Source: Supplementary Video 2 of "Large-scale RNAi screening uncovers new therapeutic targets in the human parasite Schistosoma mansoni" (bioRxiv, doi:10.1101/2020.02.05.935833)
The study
The authors screen gene function by RNAi in adult worms, then use literature and database searches to choose 14 existing compounds predicted to act on worm proteins, and test them on worms in culture.

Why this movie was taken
To show living adult worms after 72 hours in culture with individual compounds at 10 µM. DMSO is the negative control and praziquantel (PZQ) the positive control. The greyscale images appear to be transmitted light, with no fluorescent marker; coloured text is an overlay. The movie seems to be a series of clips, one condition after another, so different worms appear after each cut; the order of conditions is not stated. The first frame shown has no label. Frame interval and scale are not given.

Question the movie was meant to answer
How do the worms' movement, shape, tissue appearance and attachment to the dish compare between conditions?

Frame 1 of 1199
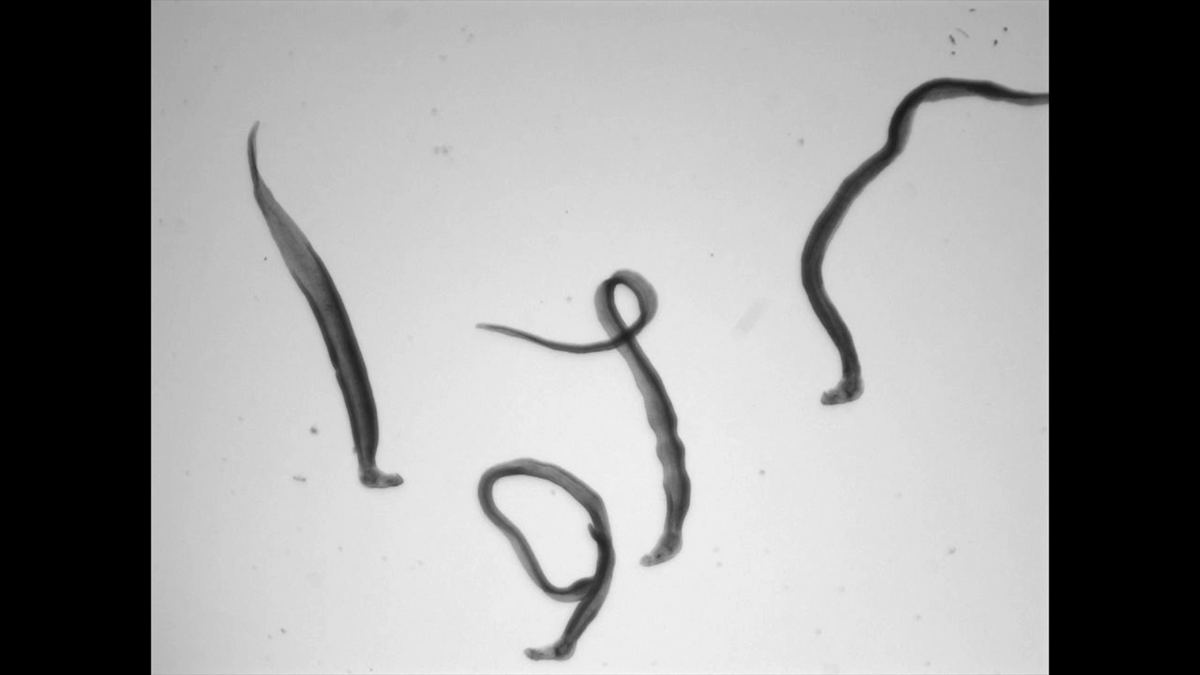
These are four adult *Schistosoma mansoni*, probably males, since each has a broad, flattened body whose sides seem to roll inward as they do around the gynecophoric canal, the groove that holds a female. At the short, bent head end, an oral sucker surrounds the mouth and a ventral sucker lies just behind it; in the host these grip the vein wall. From other work, a living syncytial tegument covers the worm, handling nutrient uptake and immune defence, and is renewed by stem-cell progeny. Beneath it, nerves coordinate circular and longitudinal muscle, so the body bends, stretches and shortens.

The experiment asks which of these systems fail after 72 hours with a compound. Praziquantel, the positive control, is known to drive calcium entry, muscle contraction and tegument damage.

Here the worms are long and supple in outline, one looped over itself and another bent into a ring, with smooth margins and tapering tails. The looped worm's gently scalloped flank probably reflects local muscle contraction. None shows the shortening expected of praziquantel-type paralysis or obvious tissue breakdown. The heads are angled as if the suckers hold the dish, but one still cannot establish attachment or movement. This would suit the DMSO control, though the clip is unlabelled.

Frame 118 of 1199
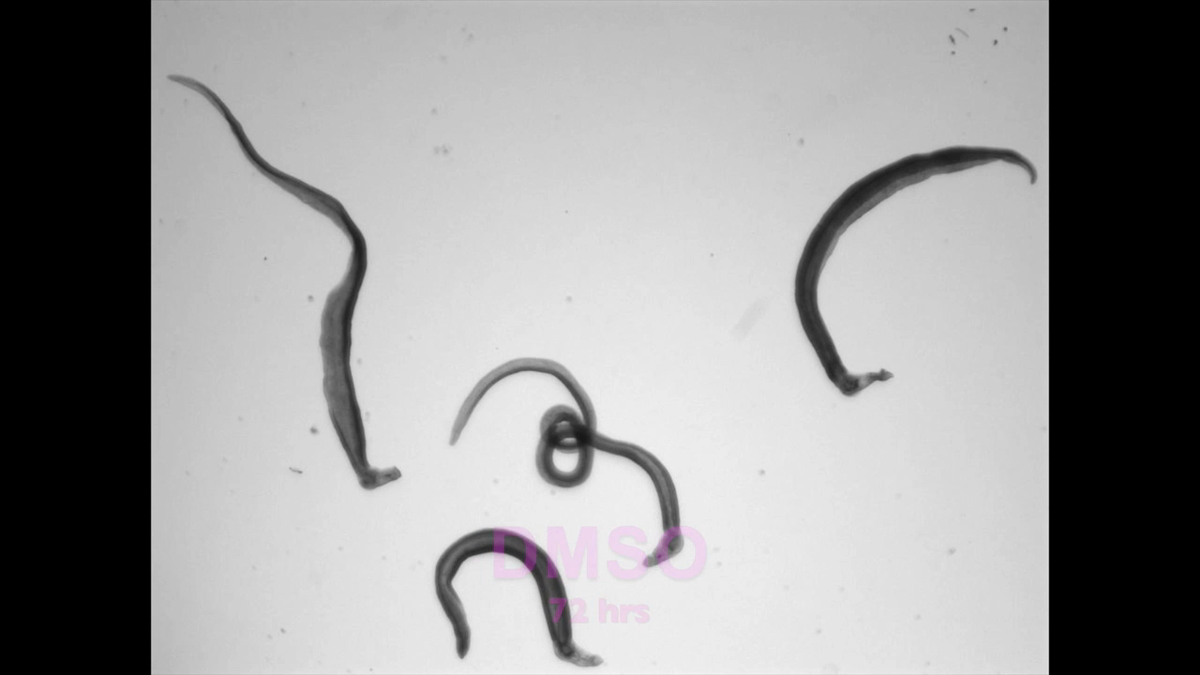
The label confirms this is the DMSO control, and after 72 hours in culture the worms' nerves and muscles are clearly working. All four hold nearly fixed points just behind the mouth while their bodies sweep and coil, the best sign so far that they grip the dish. The ventral sucker is probably the main grip: in the right-hand and lowest worms, the oral end swings to the opposite side while the neck base barely shifts. The left worm repeatedly pushes its oral end out and pulls it back around an equally steady neck, as a probing mouth would.

The central worm winds its mid-body into a double coil, probably by contracting longitudinal muscle more on one side. The left worm's trunk, quiet at first, later stretches its tail into a thin, wavy extension, as circular muscle squeezing the soft body would produce. The right-hand and lowest worms end shorter and thicker, consistent with longitudinal contraction. Each worm moves on its own schedule, unlike sustained praziquantel-type contraction, and the body margins remain intact. This sets the healthy baseline.

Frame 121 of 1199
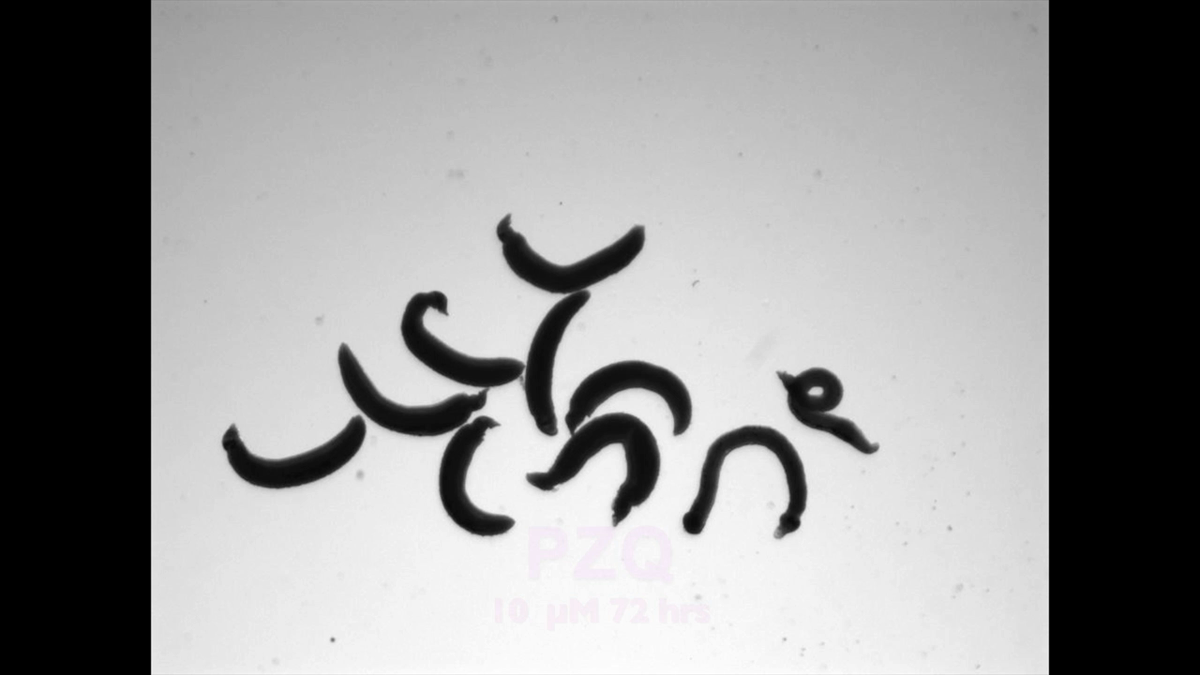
These are different worms after a cut: ten that spent 72 hours in 10 µM praziquantel, and their musculature appears locked in shortening. Most are short, thick crescents with blunt tails, where the DMSO worms stretched into long, tapering bodies. From other work, praziquantel opens the worm's TRPM channel, TRPM_PZQ, and the resulting calcium entry produces sustained muscle contraction. That probably explains why nearly all share this posture, rather than each following its own schedule.

The bodies are almost opaque, with no inner detail or translucent flanks visible. Contraction packs tissue into a thicker light path, but condensed or dying tissue may add to this. The margins look rough, especially near the heads, consistent with tegument damage, though this silhouette cannot show surface lesions directly. Two worms are thinner, one curled into a ring, so the response varies. The clip has only just begun, so paralysis and loss of sucker grip remain unproven.

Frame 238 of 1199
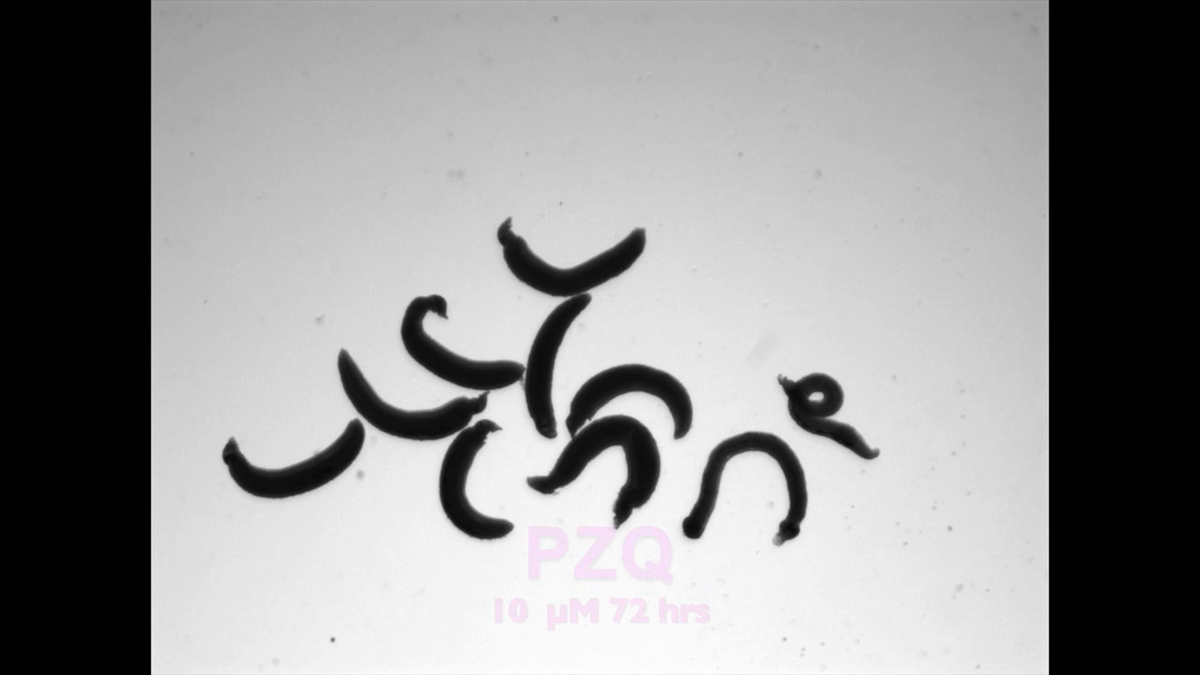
The praziquantel-treated worms' neuromuscular system produces no visible movement. All ten hold the same bends throughout: no head swings, no tail stretches, and the coiled worm neither tightens nor unwinds. This supports the earlier suspicion of paralysis, since DMSO worms coiled and extended over a similar number of frames. Sustained calcium entry through TRPM_PZQ could have locked the muscle in contraction; after 72 hours, energy failure and rigor-like stiffening are also possible. Stillness and opacity alone cannot separate deep paralysis from death.

The worms slip slightly in the same direction, the leftmost most clearly, while many specks in the background stay put. Each keeps its shape, so this is probably passive drift in the medium rather than crawling. DMSO worms pivoted about anchored necks; here heads and bodies slide together, suggesting the suckers no longer grip. The rough margins persist without visible new breakdown, so any tegument damage was probably done before filming.

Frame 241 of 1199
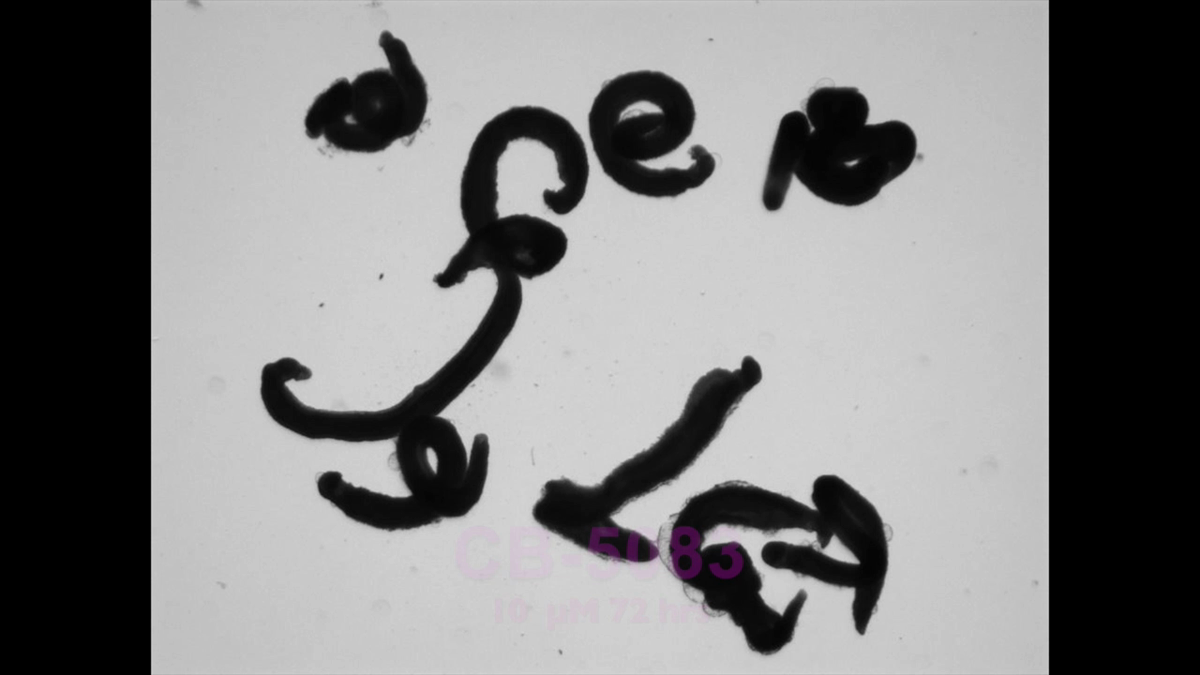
These are different worms after a cut, held 72 hours in 10 µM CB-5083, and their surface seems to be failing. Thin, transparent blisters and ragged fringes stand off many flanks, largest around the clustered worms. They suggest tegument or its membrane lifting away, though shed material stuck to the worms could look similar. The praziquantel worms had rough margins but no such blisters.

From other work, CB-5083 inhibits p97, an ATPase that pulls ubiquitin-tagged proteins from membranes and complexes so the proteasome can degrade them. Blocking it causes misfolded proteins to build up and stresses the endoplasmic reticulum. A tegument that depends on steady protein supply and membrane renewal would probably suffer, but this movie shows no molecular step.

The worms are dark and opaque, yet many remain long and coiled or folded, unlike the short praziquantel crescents. That argues against the same uniform contraction. The clip has only just begun, so movement and sucker grip cannot yet be judged.

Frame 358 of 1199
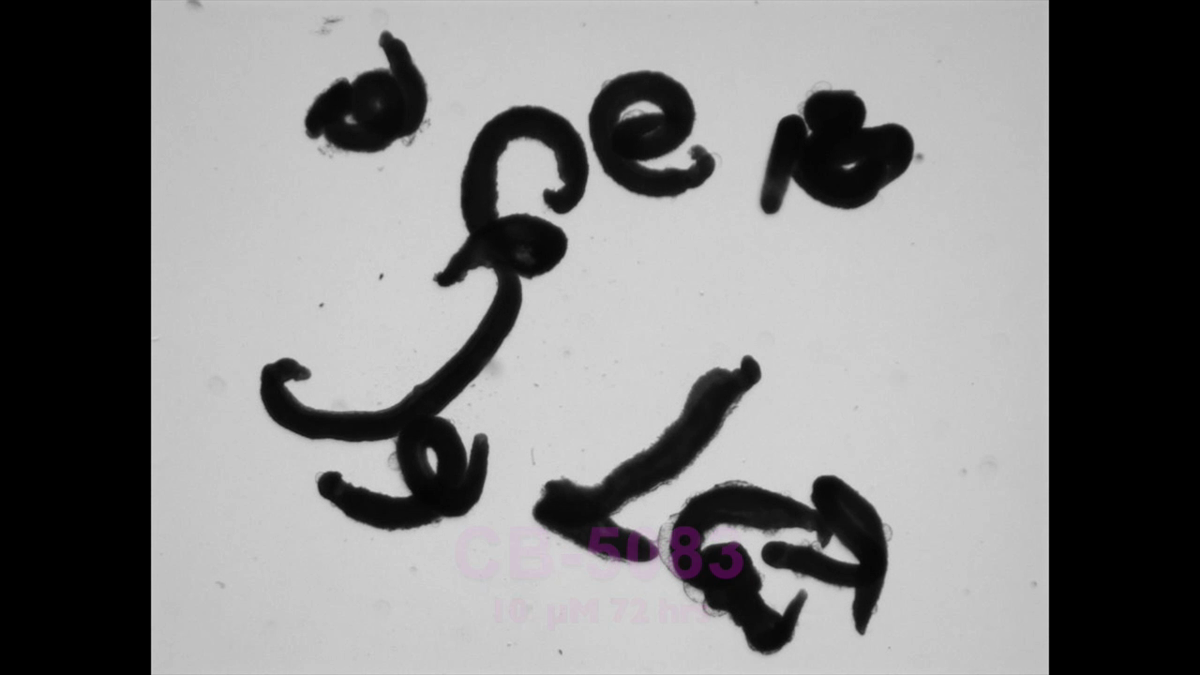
The CB-5083-treated worms' neuromuscular system now appears silent: no coil tightens or opens, no tail extends and no head swings, over about as many frames as the DMSO worms needed to sweep and coil. Only the tangled worm beside the short rod-like body shifts slightly with it, and both keep their shape, so this is probably passive settling on bodies that are not firmly gripping. The others stay put, but a motionless worm resting on the dish need not be attached.

Because these worms stopped in varied long, coiled or folded postures, praziquantel-like calcium-driven shortening is a poor explanation. More likely, muscle, nerve and tegument failed together as blocked p97 let damaged proteins build up, though deep paralysis and death look alike here. The blisters and ragged fringes neither grow nor detach, so the surface damage was already in place before filming, and loss of movement probably was too.

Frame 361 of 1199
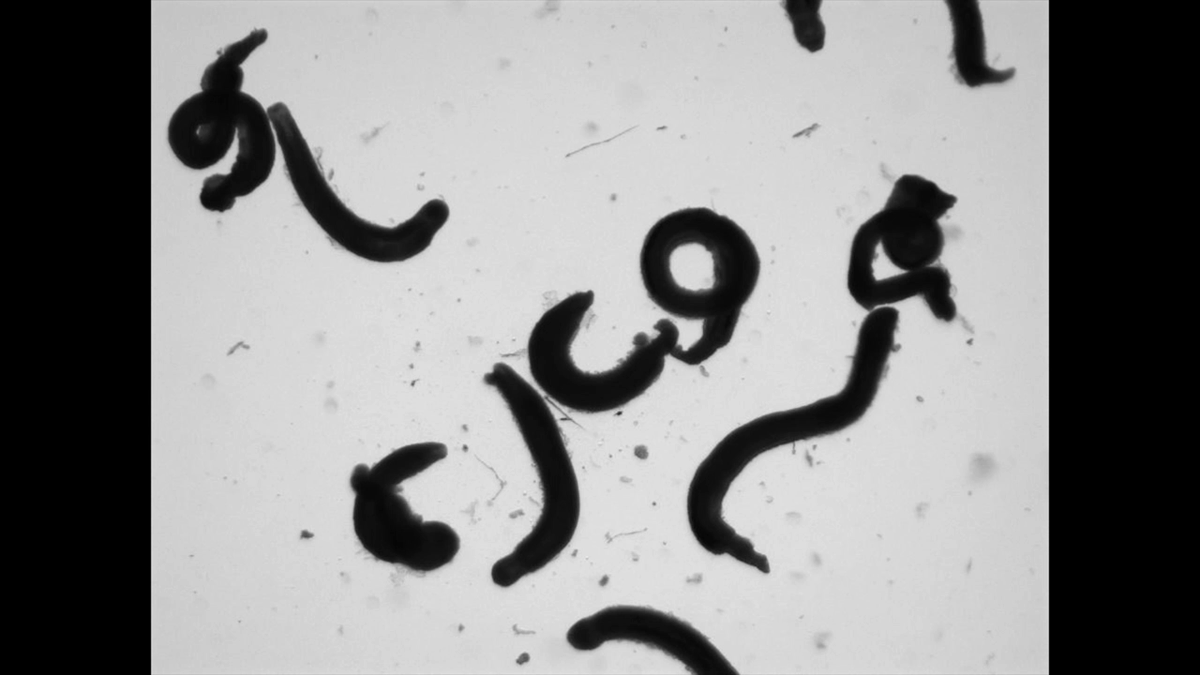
These are different worms after a cut, about eleven in view, and their tissues look compromised, although no label yet names the compound, so the damage cannot be tied to a target. The bodies are dark and opaque, unlike the supple DMSO worms, and a fine, ragged fringe runs along many flanks and around several narrowed ends. This probably reflects a roughened or shedding tegument. The large transparent blisters of the CB-5083 worms are not evident, so the surface may be failing in a different way or to a different degree. Flecks and threads in the medium could be shed tissue or culture debris.

Rings, coils, crescents and long, gently bent bodies occur together, which argues against uniform praziquantel-like shortening. In the central crescent-shaped worm, two knobs at the head end, probably the oral and ventral suckers, stand out in profile. A ventral sucker facing sideways is unlikely to be gripping the dish, but with the clip just begun, movement and attachment in the group remain unjudged.

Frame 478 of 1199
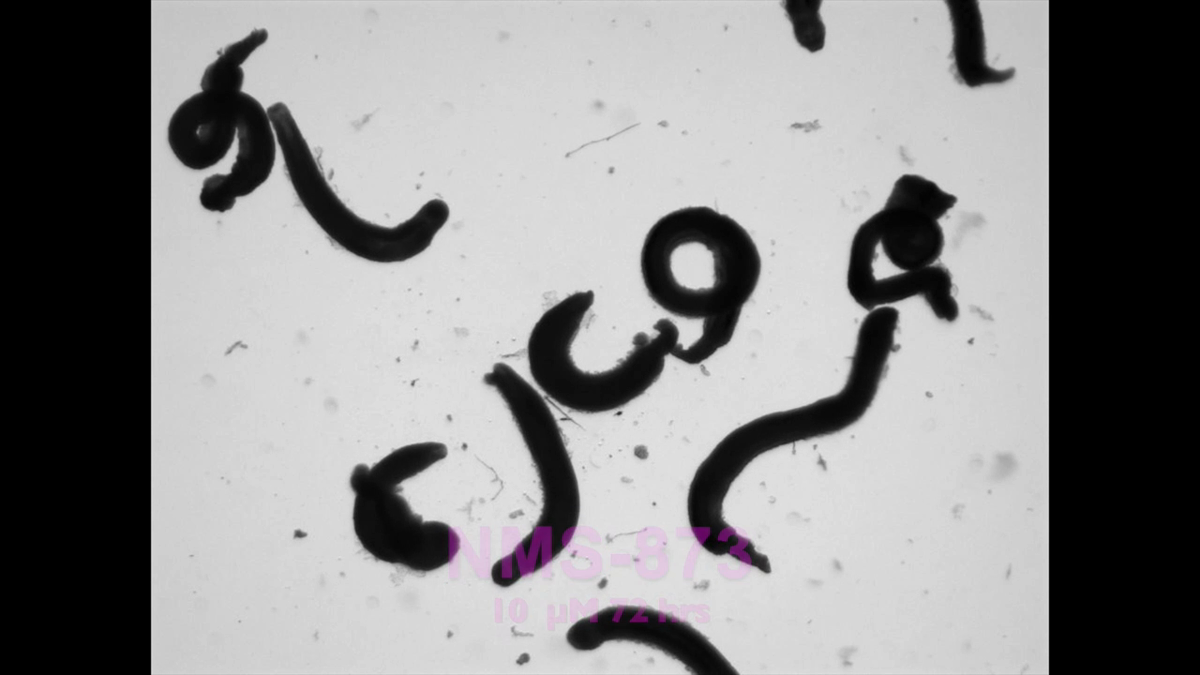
The label names NMS-873, and these worms' neuromuscular system is silent after 72 hours. Rings stay wound, long bodies keep their bends, and no head or sucker stirs, over about as many frames as the DMSO worms needed to coil and stretch. Loose flecks drift past, so the medium is moving while the worms stay put. Their weight could explain that without any grip, and the crescent worm's suckers remain in profile, off the dish.

From other work, NMS-873 inhibits p97 allosterically, whereas CB-5083 competes with ATP. Two different inhibitors leaving worms dark, motionless and stopped in varied postures supports loss of p97 as the shared cause, probably through protein-damage stress in muscle, nerve and tegument. However, NMS-873 also impairs mitochondrial respiration in mammalian cells, so energy failure could contribute. The ragged fringes do not visibly spread, so the damage preceded filming; death and deep paralysis still look alike.

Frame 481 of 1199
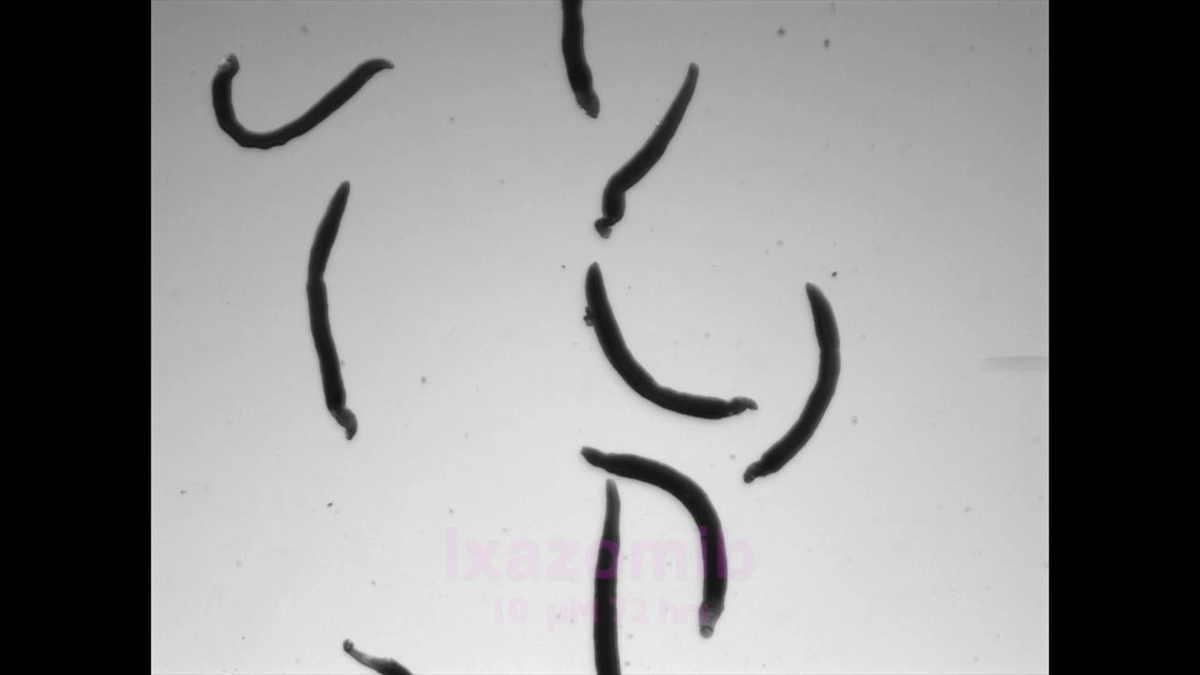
These are different worms after a cut, about nine in view, held 72 hours in 10 µM ixazomib, and they lie in simple, open postures: straight or gently arced, without the tight coils of the p97-inhibited worms or the thick praziquantel crescents. They are not stretched out, however. Their bodies are only about 9–14 times as long as wide, against roughly 14–36 in DMSO, so some longitudinal tone or shrinkage is as plausible as limpness. Each worm also covers about half the area of a DMSO worm, which could mean smaller bodies or a lower magnification.

From other work, ixazomib blocks the proteasome's β5 proteolytic site, downstream of p97, which delivers many ubiquitin-tagged proteins for degradation. Both drugs should leave damaged proteins to accumulate, yet margins here are mostly smooth, with no blisters or continuous fringe, only a small tuft on one central worm. The tegument therefore seems better preserved in outline, perhaps because p97 also does membrane work the proteasome does not. Finer damage could be hidden: another proteasome inhibitor, MG-132, caused tegument peeling visible by electron microscopy (PMC5595316). Several small heads are bent or pinched at the neck; grip and movement remain unjudged.

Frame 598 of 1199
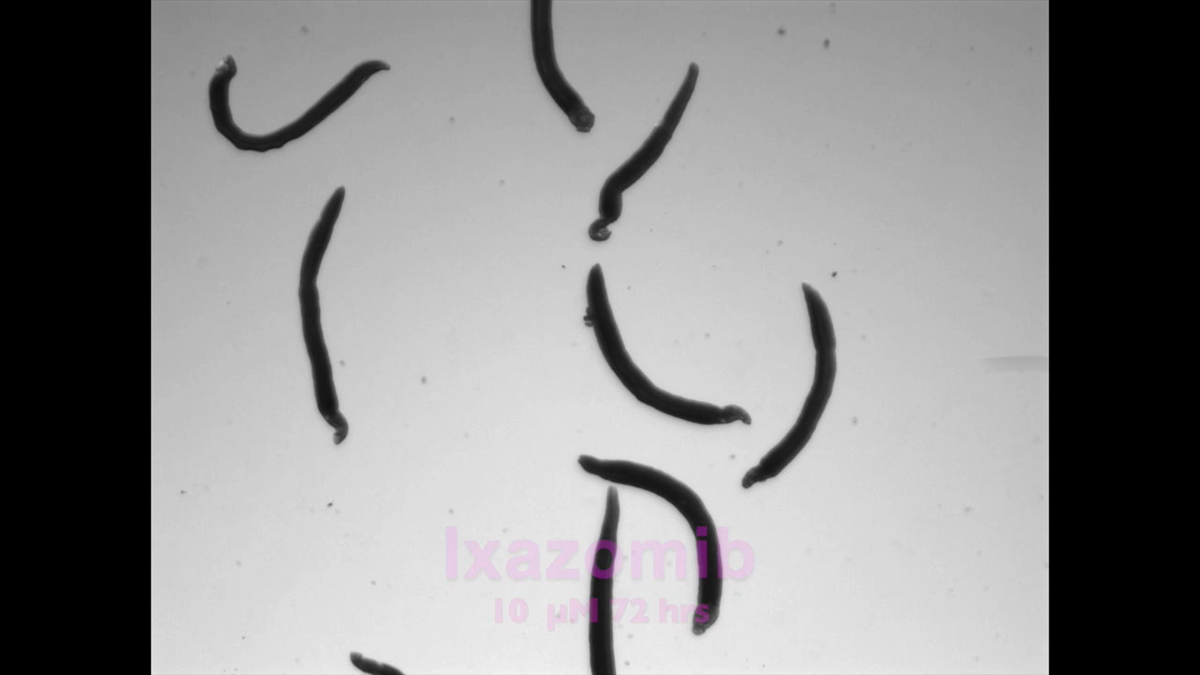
The ixazomib-treated worms are not all dead: their neuromuscular system still drives small movements, mostly at the head, while most trunks keep their shape. The worm with the kinked neck gradually curls its head into a hook, the central worm's head bends over, and the partly visible lowest worm draws in its head end late on. One worm entering the view bends its forebody early, so trunk muscle is not silent in every animal.

Head muscles, close to the cerebral ganglia, may retain function longer than trunk muscles. The held arcs cannot tell whether the trunks are slack or stiff, but the absence of DMSO-like coiling or stretching shows that they are rarely driven. Several bodies slide slightly while background specks stay put, suggesting weak or absent sucker grip.

The p97-inhibited worms showed no such movement. Ixazomib may block degradation only partly, or spare other p97 functions, leaving enough energy and excitability for local contractions. Margins remain largely smooth, without visible new tegument damage.

